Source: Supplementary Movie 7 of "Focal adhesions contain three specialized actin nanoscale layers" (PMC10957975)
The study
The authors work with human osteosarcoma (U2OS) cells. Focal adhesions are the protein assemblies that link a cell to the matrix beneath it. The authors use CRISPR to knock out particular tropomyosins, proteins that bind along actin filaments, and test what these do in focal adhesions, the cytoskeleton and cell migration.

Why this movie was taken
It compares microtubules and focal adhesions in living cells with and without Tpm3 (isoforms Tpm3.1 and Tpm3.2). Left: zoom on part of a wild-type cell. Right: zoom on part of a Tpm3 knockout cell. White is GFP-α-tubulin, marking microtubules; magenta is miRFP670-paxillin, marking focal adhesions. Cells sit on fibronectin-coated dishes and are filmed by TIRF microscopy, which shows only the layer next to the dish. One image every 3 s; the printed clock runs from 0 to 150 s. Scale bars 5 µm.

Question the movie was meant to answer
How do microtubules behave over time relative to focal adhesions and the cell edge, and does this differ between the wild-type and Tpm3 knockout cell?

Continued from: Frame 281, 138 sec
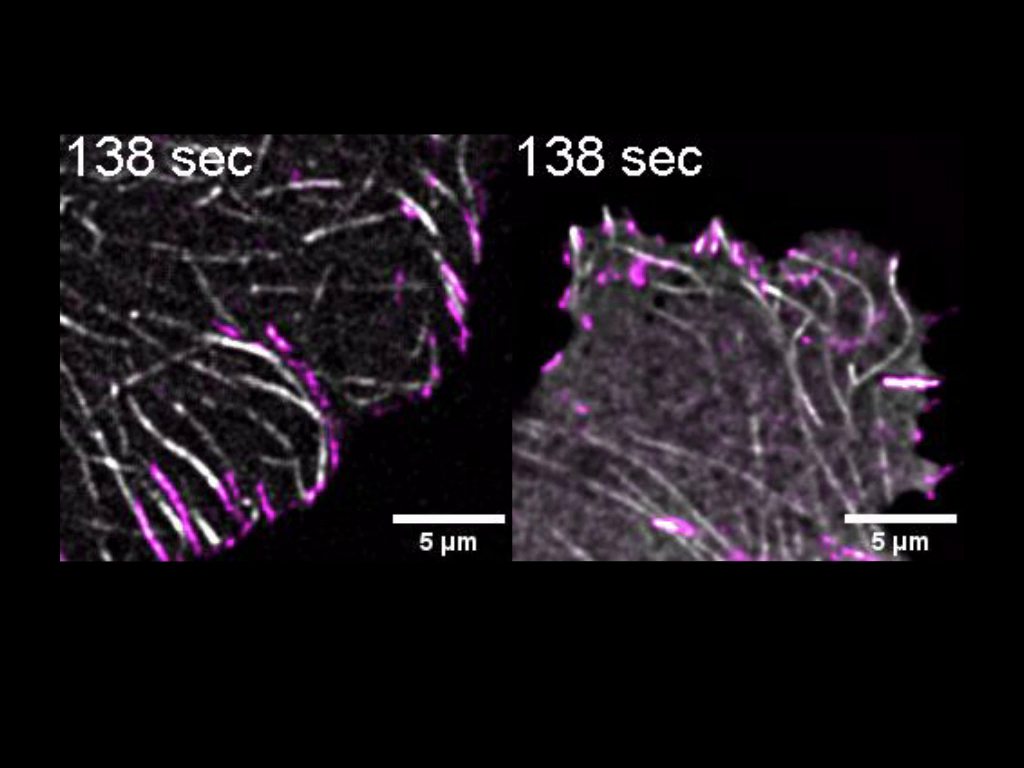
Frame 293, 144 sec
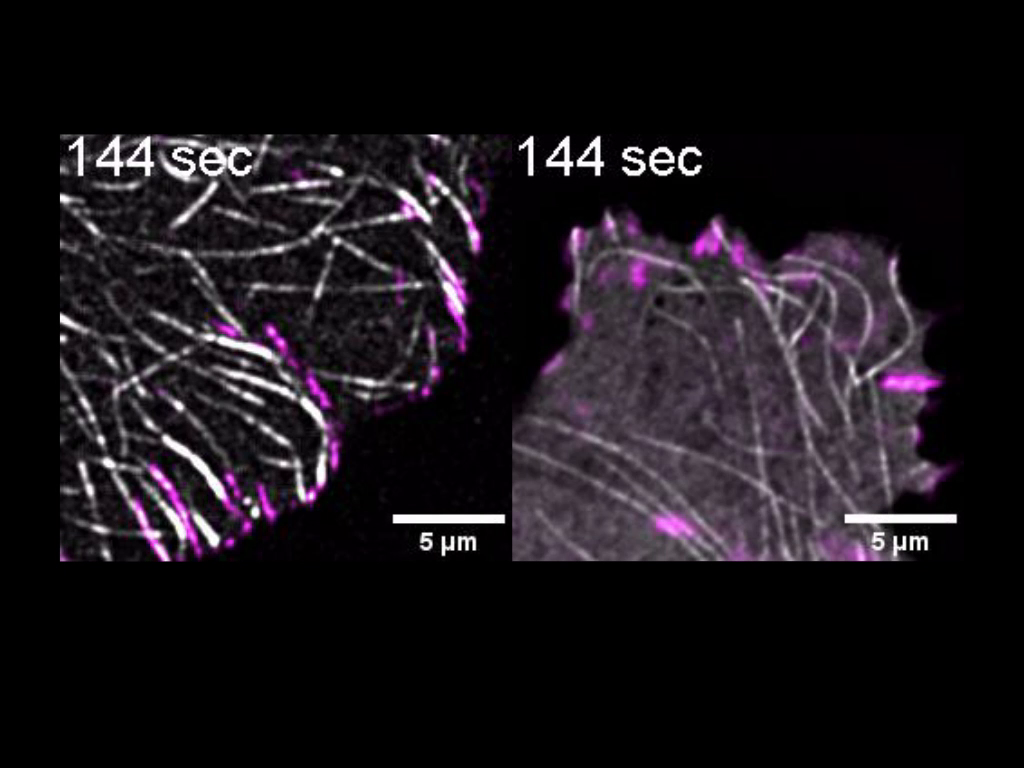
The wild-type cell holds much of its microtubule array just above its adhesions, so apparent arrivals need not be new growth. Between 138 and 141 s, two segments join across about 1 µm into one long, bowed microtubule, more likely by settling and straightening than by growth alone. At 144 s, tubulin brightens by about half across the cell and many shafts appear at once, including one leading to the innermost adhesion. The knockout image changes in the same step, though it is a different cell, so refocusing is the likely cause. The tubulin linking the bundle to the adhesion chain thins at 141 s and partly returns.

In the knockout, the microtubule at the upper-edge adhesion keeps its end there, now for about 18 s. The upturned bend at its base now looks more like overlap with a second microtubule than buckling. Interior microtubules and an arc inside the protrusion become clearer as paxillin blurs, and the loop's arch is visible again, so it had probably lifted rather than broken. The fading of small adhesions is probably defocus, not disassembly. The tubulin signal filling the long adhesion halves in the same step while microtubules stay visible, so that signal alone is weak evidence of a captured microtubule.

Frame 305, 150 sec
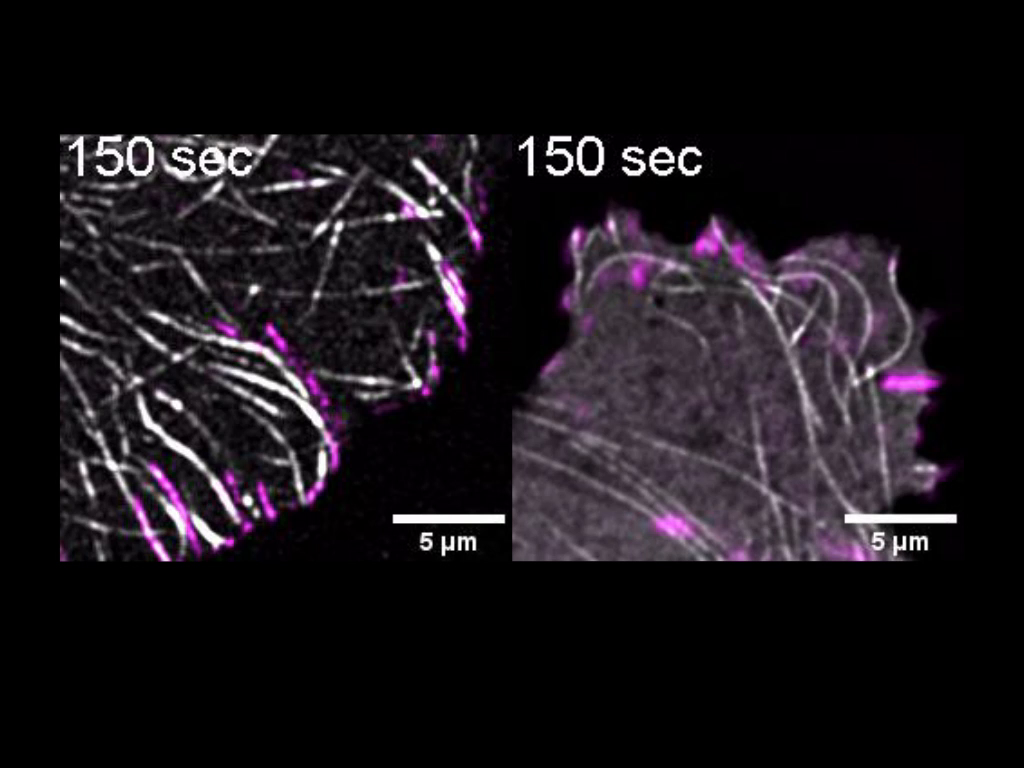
The wild-type cell ends the recording with its adhesion chain again lined by thick microtubule tracks. The link that thinned at 141 s is restored by 147 s and still runs along the inner side of the paxillin patches at 150 s. Deeper in, separate pieces join by 147 s into one sharply kinked shaft leading to the lower-edge adhesions, probably by settling into the TIRF layer. Another gains about 2 µm of visible length by 147 s and loses it by 150 s, more likely vertical movement than growth and shrinkage.

In the knockout, interior microtubules lose their upper parts, about 3 µm in one case, by shrinking or lifting. The one at the upper-edge adhesion stays there, its tip still since 129 s, and tubulin strengthens at a small outer-edge adhesion. Tpm3 loss therefore prevents neither access nor sustained contact. What differs is organization: sparser microtubules, many arcing inside the protrusion, against dense wild-type tracks. In HeLa cells, breaking the link between KANK1 and talin turns microtubule growth parallel to the edge (PMC4995097), so weaker guidance or capture could explain the arcs, but one cell of each cannot establish it.

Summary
Microtubules grow and shrink at their plus ends, while adhesions anchor actin to fibronectin through integrins. Here microtubules rearranged within seconds beside nearly stationary adhesions. In the wild-type cell, one grew past an isolated adhesion at about 0.4 µm per second, reached the concave margin (0-18 s), shrank back to that adhesion by 30 s, then regrew to the margin by 39 s. Others replaced one another at the same paxillin patches, with one contact lasting about 6 to 12 s (69-78 s). A microtubule also swung onto the isolated patch and off again (96-108 s). Thick tracks lined the inner side of the adhesion chain, clearly at 90, 120 and 150 s.

In the knockout, microtubules entered the protrusion throughout, often bending inside its margin. Some visits were short: one microtubule grew straight to the edge by 51 s and was gone by 60 s. Others lasted: a curled one kept its tip at a faint paxillin dot from 27 to 39 s, a filament lay along the long adhesion from 72 to 99 s, and a slowly creeping tip stopped on an upper-edge adhesion from 129 to 150 s. A long-lived loop lost its arm at 132 s and was replaced by a straighter shaft at 135 s, but its arch was visible again at 144 s. Sudden whole-image changes (wild type at 54, 72 and 144 s; knockout at 90 and 144 s) probably reflect focus rather than growth.

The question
The movie answers this partly. Wild-type microtubules repeatedly approach, end at or run along edge adhesions, with persistent tracks beside the chain (0, 90, 120, 150 s). Knockout microtubules are also dynamic and reach adhesions, but more often arc inside the protruding margin (78, 114, 120, 150 s). They are sparser too: about 0.6 µm of traced microtubule per square micrometre throughout, against about 0.85 in the wild type at 72-126 s, although the two match at 54-63 s when the wild-type image is dim. In both cells paxillin patches overlap tubulin about 1.6 to 1.8 times more than displaced copies of the patches do, so this movie shows no clear difference in overall association, and several knockout contacts outlast some wild-type ones. The arcs fit weaker guidance or capture without Tpm3. However, the compared regions differ in shape and adhesions, the tubulin backgrounds differ, and each genotype is represented by one cell, so Tpm3 cannot be assigned as the cause.

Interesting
1. A wild-type microtubule shrinks back to an adhesion it had grown past, then regrows from there at nearly the same rate (24-39 s). The adhesion may have promoted rescue, or the tip may have stopped there by chance. The regrowth is fairly clear, the cause uncertain, and lifting could add to the fast retreat. EB1 or EB3 comets filmed with paxillin, comparing rescue positions with adhesion positions before and after CLASP or KANK depletion, would test this.

2. Adhesions remain through repeated contacts (18-39, 69-78, 72-102 s). In HT1080 cells, forcing the link between KANK1 and talin raises microtubules at an adhesion for about a minute; they then withdraw before the adhesion slides and disassembles (PMC11217342). Contacts here may be too few or brief, or turnover may take longer than this recording. I am confident the adhesions persist, less so why. Longer movies could relate contact number and duration to paxillin loss, with nocodazole washout as a further test.

3. A knockout tip creeps along the margin for about 30 s, then moves faster onto an upper-edge adhesion and stays there while its shaft bends (93-150 s). The adhesion could capture it, or the margin could block it. Confidence is good for the arrest, low for capture. EB3 tracking, actin-flow measurement, and laser-cutting the shaft to see whether its tip stays would distinguish these.

